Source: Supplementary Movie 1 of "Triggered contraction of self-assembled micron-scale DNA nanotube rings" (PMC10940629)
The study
The authors build hollow nanotubes from synthetic DNA tiles and mix them with starPEG-(KA7)4, a four-armed polymer carrying positively charged peptides. They use microscopy, theory and simulations to test how this crosslinker organises the nanotubes, as a synthetic counterpart of cytoskeletal filaments. There are no cells.

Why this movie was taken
To look at the nanotubes with crosslinker in solution, not immobilised on a surface, in an unconstrained 3D environment. The sample is 50 nM DNA tiles and 500 nM TAMRA-labelled starPEG-(KA7)4 in 1x PBS with 10 mM MgCl2. It is a single-panel confocal time series, one colour (yellow-orange on black). Elsewhere in the paper yellow is Atto633-labelled DNA; the caption mentions only the TAMRA label, so it is unsure which label is shown. The printed clock (min:s) runs from 00:00 to 35:12. Scale bar 10 µm. The file repeats many frames.

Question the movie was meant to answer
What do the structures formed by nanotubes and crosslinker look like in free solution, and how do they behave over time?

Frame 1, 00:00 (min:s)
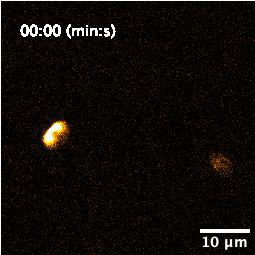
DNA tiles join through complementary sticky ends into hollow nanotubes, typically about ten nanometres wide, many micrometres long and stiff enough to resist sharp bending. Their phosphate backbones are negatively charged and repel one another, although the magnesium in the buffer screens much of this. Each starPEG-(KA7)4 carries four lysine-rich peptide arms that can bind DNA at several points, so one molecule can bridge neighbouring tubes, or two stretches of the same tube, and pull them into bundles. The energy gained by overlapping must then compete with the cost of bending. Filming in free solution asks what shape that balance produces when no surface holds the tubes flat.

The nanotube material is already condensed at clock zero: two compact bodies stand in an otherwise nearly empty field, with no long free filaments resolved. The brighter body, about 6 µm long, is a strongly curved bundle with a dimmer concave side. It could be an open arc, or a closed ring tilted so that only part lies in the focal plane; one frame cannot decide. The fainter body, roughly 5 µm across, probably lies mostly out of focus. Either label would mark such a crosslinked bundle, so the signal does not separate DNA from crosslinker.

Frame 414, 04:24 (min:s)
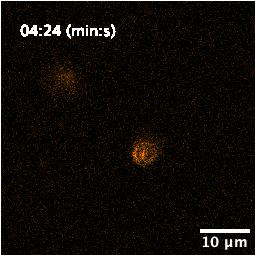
One closed ring of crosslinked nanotubes tumbles freely in the solution and can be followed from the start, because it moves at most about 5 µm between images 4 s apart. It passes through arcs with dim far sides, edge-on bars and open loops at 01:16 and 02:56, so the curved bundle at 00:00 was very probably this ring, tilted. At 02:56 it is about 5 µm across its blurred outer edge and 3.5 µm between the midlines of its wall. The rod at 00:46, 4–5 µm long, is a separate bundle seen together with the ring, and the compact spot at 02:10 is probably such a rod end-on. A third body is a bundle at least 8 µm long.

Meeting does not always lead to capture. A small body passes about 2 µm from the ring's edge at 00:11–00:15, and the long bundle comes similarly close at 01:05–01:12; both leave. A depth offset, or too brief a contact for starPEG arms to bridge, could explain this.

The ring reorients within seconds, as thermal rotation of so small a body in water allows, so no active force is needed. Closure probably preceded recording, with starPEG bridges holding overlapped nanotubes against their bending stiffness. By 04:24 only faint bodies remain, but the ring was sharp at 04:21, so it has left focus rather than dissolved.

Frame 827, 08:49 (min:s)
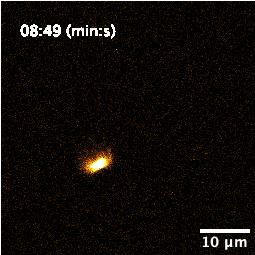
The same closed ring tumbles through the focal plane during this whole interval, keeping its size as its orientation changes. It appears nearly edge-on at 06:35 as a narrow, slightly kinked body about 4–5 µm long, as a narrow ellipse at 07:21, as a complete loop with an open centre at 08:03, and as a tilted band with a blurred side at 08:49. It usually moves about 1.5 µm between images 4 s apart, a diffusion coefficient near 0.2 µm² per second, which matches thermal diffusion of a body this size. At 05:53 it is absent, but it is back in focus nearby 4 s later, so diffusion in depth and not dissolution removed it.

The ring neither opens nor visibly shrinks, suggesting that many weak peptide–DNA contacts together hold the bent nanotubes. The thick wall probably contains several tubes or turns, though blur and saturation exaggerate it.

A second body hovers at the field edge from about 06:00, and at 08:03 it shows as a longer curved bundle; it may be open, or a cut-off part of a larger loop, so not every assembly is shown to be a ring.

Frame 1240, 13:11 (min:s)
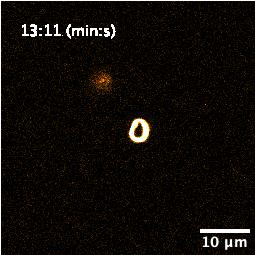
The crosslinked ring keeps tumbling without opening and returns to a flat, continuous loop at 09:55, 11:50 and 13:11, about 4 by 5 µm across with a dark centre. It can be followed through the whole interval, fading to haze only for single views such as 11:08 and 12:01, so the faint body at 11:46 and the arc at 12:28 are this ring, defocused and tilted.

The opening narrows at one end at 13:11, as it also does at 06:12. Because this teardrop shape recurs, it is probably part of the ring, where tubes are unevenly stacked and the bundle bends less uniformly than in a perfect circle, although residual tilt adds to it.

A small body drifts about 4 µm from the ring's edge at 09:59–10:10, nearly touches it at 10:14 and overlaps it in projection at 10:18. By 10:22 the two are separate again and the ring goes on alone, so this meeting ended without visible capture.

A straight, thin rod about 7 µm long is sharp at 10:45 and again, often tapered, at 11:12–11:46 and from 12:36. In none of these views does it open into a loop, so it is probably an open bundle and not a second ring edge-on. It stays apart from the ring in this interval.

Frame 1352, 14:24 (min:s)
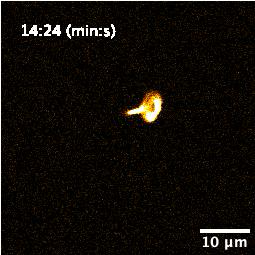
A straight bundle drifts up to the tumbling ring and sticks to it, so crosslinked assemblies can still join after they have formed. The rod is 6–7 µm long and sharp at 13:18. The two centres are about 12 µm apart at 13:11 and nearly 6 µm at 13:37, with about 1 µm between their edges; from 13:41 they touch. They then stay together in every view to 14:24 in which the rod is in focus, while the ring changes tilt, which is too persistent for a chance overlap in projection. The rod is lost at 14:04–14:08, probably in depth, and is back on the ring at 14:12.

Diffusion alone could bring them together. Probably, starPEG arms left exposed on one surface then bridge to DNA on the other. The rod protrudes by about 4–5 µm, touching the ring at or near its end instead of lying along the wall. Wrapping would gain contacts but cost bending energy, and less than a minute may be too short for it. The ring shows no sign of opening.

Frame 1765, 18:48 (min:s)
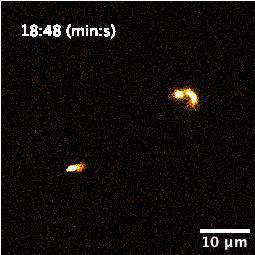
The ring and the rod stuck to it now tumble as one unit, which makes real crosslinking far more likely than chance overlap. The rod projects from the ring at 14:50, through most of 15:17–17:01, and again at 17:55–18:37, about 5 µm long at 16:38. At 15:52 and 16:38 the ring stands edge-on and the rod leaves its plane steeply. This geometry explains why the rod is missing when the ring lies nearly flat, at 15:29–15:33 and for about half a minute from 17:16: the rod then points along the optical axis, out of focus. The contact has thus probably held for about five minutes, with starPEG bridges near the rod's end, and the rod has not wrapped round the ring.

The rod seen at 15:10 is another assembly: it lies nearly 30 µm from the ring, and a short bundle that is probably the same one is later visible together with the ring and its rod. It drifts within about 13 µm around 17:12 without joining.

The arc and adjacent spot at 18:48 could be an optical slice through the tilted ring and rod; breakage is not shown.

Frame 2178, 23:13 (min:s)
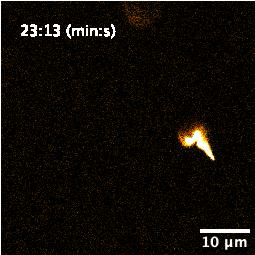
The ring and its attached rod keep tumbling as one crosslinked particle, and many views now show both parts together. At 19:35 the ring is an unbroken loop with a faint trace of the rod at its rim, so the arc at 18:48 was very probably a slice through an intact, tilted ring. The rod projects about 5–6 µm from the rim at 21:45 and 23:13. Between 22:31 and 22:58 it turns to nearly the opposite direction, passing through compact views in which it points along the optical axis. The starPEG-bridged contact made at 13:41 has lasted over nine minutes. Thermal rotation suffices, although projection could hide some flexing at the joint.

The rod narrows from a broad base to a sharp tip even when in focus. At 21:37–21:41 its base appears to fork into two strands that reach the edge-on ring at separate points. Its tubes may therefore splay onto the ring wall and gain contacts, and stiffness, without full wrapping. The bright band crossing the ring at 20:17 is probably overlap from tilt, because the opening returns by 20:24.

A small separate bundle comes sharply into focus from 20:40 and passes within about 3 µm of the ring's edge at 20:55, but does not join.

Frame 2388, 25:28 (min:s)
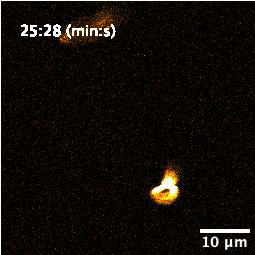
The ring and its rod stay joined through another series of tumbles, so the starPEG-bridged contact has probably now lasted nearly 12 minutes. At 23:56 the ring stands nearly edge-on and the rod projects about 5 µm steeply out of its plane, much as at 16:38. This suggests a fairly stiff joint, probably held by several bridges, with no progressive wrapping. The base again looks forked at 23:25, as if two strands were fixed to the ring. The rod is not obvious at 23:36, probably because it points along the optical axis. At 25:05 its tip is sharp while the ring is haze; by 25:28 the open ring is back in focus and the rod fades in depth.

A separate rod, about 3 µm in focus at 25:05, lies some 16 µm away. It is unlikely to be a broken-off piece, because haze was already there at 24:34 and the ring keeps its rod. At the field edge, a long bundle flickers in and out of focus and at 25:20–25:24 is sharp, gently curved and about 11 µm or more long. The elongated haze at 25:28 is therefore this same bundle out of focus, so a long open bundle does coexist with the ring.

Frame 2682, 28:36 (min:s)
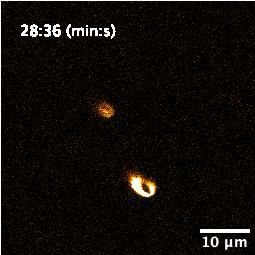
Two open bundle forms now share the solution with the ring, so crosslinking does not force every nanotube assembly to close. At 26:14–26:22 the long bundle is in focus with both ends in view, about 12–13 µm long. It changes within seconds between a gentle arc and an S-shape, hooked at one end, so thermal forces can bend it. At 26:29 one end carries a small knob, perhaps folded-back or splayed tubes. Its length only just exceeds the ring's circumference of about 11 µm, so closing to that size would leave little overlap for starPEG to bridge; its ends also may simply not have met. A rod of 4–5 µm, straight or only slightly bent, is probably the same body in views from 26:29 to 28:36. Closing it would need a loop barely 1 µm wide. Nanotubes condensed with spermine do form rings with a median near 1.3 µm (PMC12532283), so bending cost would depend on how thick this bundle is.

The ring keeps its rod: at 26:14 and 26:48 the rod's base looks forked where it meets the ring, and at 28:01 the ring is nearly edge-on with the rod projecting about 6 µm steeply, over 14 minutes after joining. By 28:36 the opening is visible again, and haze at one end is probably that rod tilting out of focus. No new joining or breakage is seen.

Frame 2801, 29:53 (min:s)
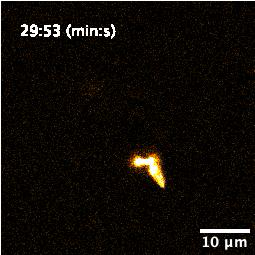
The ring and its rod remain joined through further tumbling, so the contact made near 13:41 has probably lasted 16 minutes. At 29:03 both are in focus together: the loop, about 4 µm across, is closed, and the rod runs tangentially into its wall. The straight edge measures nearly 8 µm, about half of it beyond the ring. I would therefore soften the earlier end-contact reading: the rod may lie along part of the wall, where side-by-side overlap would offer starPEG more bridging sites, although projection could align the two without contact along that length.

From 29:41 to 29:45 the ring is open and nearly flat and the rod is not visible, again as expected if it points out of the ring's plane. At 29:53 the pair forms a bent shape, most simply the ring nearly edge-on with the tapered rod leaving one edge at a steep angle. Tilt could reconcile this with the tangential view, but some flexing at the joint remains possible.

The separate short bundle is sharp at 28:48–28:51, if it is the same body after a step of about 7 µm, fades in depth, and is sharp again at 29:30, without joining.

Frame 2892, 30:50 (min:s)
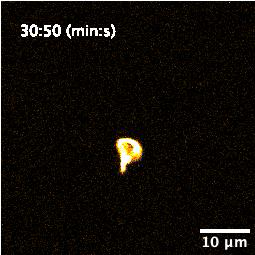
The ring and rod remain one crosslinked particle, tumbling through markedly different views within a minute, so their starPEG-bridged contact has probably lasted 17 minutes. The ring turns nearly flat at 30:08–30:16, where the rod disappears, probably by pointing out of focus. By 30:31 the ring is strongly tilted and the rod extends about 5 µm. At 30:39 only broad haze remains, yet the pair is recognisable again at 30:43: four seconds is far too short to dissolve and rebuild, so this was defocus.

At 30:50 the rod again runs into the ring wall tangentially, along a straight side nearly 7 µm long. This repeat of the 29:03 geometry supports overlap along part of the wall, where the stiff rod may also flatten the ring. Projection remains an alternative.

The separate, slightly bent bundle stays about 4 µm long while turning by roughly a right angle between 30:00 and 30:12, consistent with the faster thermal rotation of a small rod. It then fades without joining or closing.

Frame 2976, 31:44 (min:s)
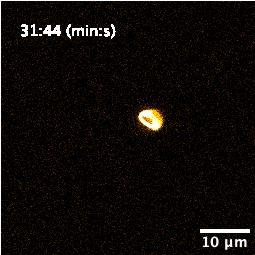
The ring and rod stay crosslinked through another run of thermal tumbling, so the contact made near 13:41 has probably lasted 18 minutes. At 30:54, only 4 s after the tangential view, the ring stands edge-on and the rod, in focus along its length, leaves it nearly at a right angle. At 30:58 a sharp slice through the tilted ring, hazy on one side, meets a blurred arm that is probably the rod. The bent and hooked views that follow are best read as slices through the same pair, because the closed, elliptical loop returns at 31:44, about 5 µm long.

At 31:36 the ring is an open, defocused loop while a compact piece at its rim is sharp. This is probably the rod, foreshortened and separated in depth from the ring, so it again seems to leave the ring's plane steeply. With the 30:54 view, that weakens my reading of overlap along the wall at 29:03 and 30:50, which may have been projection, although a flexing joint could also reconcile the views. The rod is not distinct at 31:44, probably because it is out of focus. The pair has moved about 8 µm in 54 s, in line with the diffusion measured earlier.

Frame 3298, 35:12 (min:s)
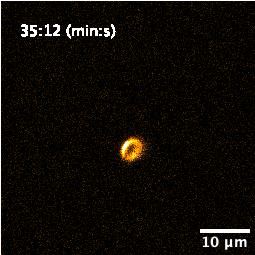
The ring and rod end the recording still crosslinked: the rod projects clearly at 34:41–34:45 and again at 35:00, more than 21 minutes after joining. At 32:19 the ring is nearly edge-on and the rod, roughly 6 µm long, leaves it at about 100°; at 33:28 the rod instead runs along one side of the ring. Both geometries recur, so a mostly rigid joint seen in different projections suffices, with limited flexing possible. A small spur at the rod's base at 33:28 may be a splayed tube. By 35:12 the loop, about 4.5 µm across, is dim and its rod indistinct, probably from defocus. Its wall midline still spans about 3.5 µm, as at the start, so the ring has not measurably contracted.

The pair moved about 17 µm in one direction by 32:53, then came more than half of the way back. Excursions of 10–11 µm in about half a minute also happened earlier, as rare large steps of diffusion would allow. A small neighbour moved the same way during 32:19–32:46, so a weak, passing flow may contribute, but it is not required.

A closed ring thus persists in free solution where open bundles were also seen, although no closure was filmed.

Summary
DNA tiles form stiff, negatively charged nanotubes. Positively charged starPEG-(KA7)4 arms probably bridge neighbouring tubes, or stretches of one tube, so overlap gains binding energy while curvature costs bending energy. Bundles were already condensed at 00:00. One closed ring can be followed from then to 35:12, with images about 4 s apart and only brief losses of focus. It is about 5 µm across its outer edge and 3.5 µm between wall midlines, and shows as open loops at 02:56, 08:03 and 13:11. It tumbles through arcs, ellipses and edge-on bars within seconds, with a diffusion coefficient near 0.2 µm² per second, as thermal motion predicts. It neither opens nor measurably contracts.

Between 13:11 and 13:41 a straight rod, 6–7 µm long, drifted to the ring and stuck. The pair then tumbled together, with the rod projecting 5–6 µm at 23:13 and 29:53, and was last clear at 35:00, over 21 minutes after joining. Other bodies passed close to the ring without being captured, near 00:15, 01:09, 10:18 and 20:55. Open bundles, one 12–13 µm long at 26:14–26:22, coexisted with the ring.

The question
The movie answers this partly. In free solution the crosslinked nanotubes include a closed, open-centred ring, so a surface is not needed to maintain the ring shape; 02:56, 08:03, 13:11 and 35:12 show this best. The ring drifts, tumbles and keeps its size. In the paper's simulated ring (Supplementary Movie 2) the radius shrinks by about a quarter before settling; nothing like that is seen here, perhaps because this ring had already settled. Not every assembly is a ring: 26:14 shows open bundles, and 14:24, 23:13 and 29:53 show the ring carrying a rod. The movie cannot show how rings form, how common they are or whether crosslinker is required, because closure preceded recording, one ring is followed and there is no crosslinker-free control. The uncertain label prevents separating DNA from starPEG.

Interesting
First, the ring captured one rod but let several other bodies pass within a few micrometres. Its surface probably keeps free peptide arms or exposed DNA, yet capture may need close or lasting contact; depth offsets could also have kept the others away. I am confident they joined, less sure why. Varying the starPEG-to-DNA ratio, or adding competitor DNA or salt, would test whether bridges cause capture.

Second, the rod projected for over 20 minutes without visibly wrapping round the ring. It usually disappears when the ring lies flat and is long when the ring is edge-on, so it leaves the ring's plane steeply, and its base sometimes looks forked, as at 21:37 and 26:14. Splayed tubes could fix the joint, while bending cost or slow crosslinks arrest wrapping. I am moderately sure, since projection hides the joint. Fast volumetric imaging would measure its angle and contact length; photobleaching labelled starPEG would test crosslinker exchange.

Third, length alone does not decide closure. The open 12–13 µm bundle is slightly longer than the ring's circumference of about 11 µm, and nanotubes condensed by spermine close into rings with a median near 1.3 µm (PMC12532283). Bundle thickness, spare length for overlap, or chance meeting of the ends may matter more. This is tentative, from very few bodies. Sorting nanotubes by length before adding starPEG, then counting rings, would test it.

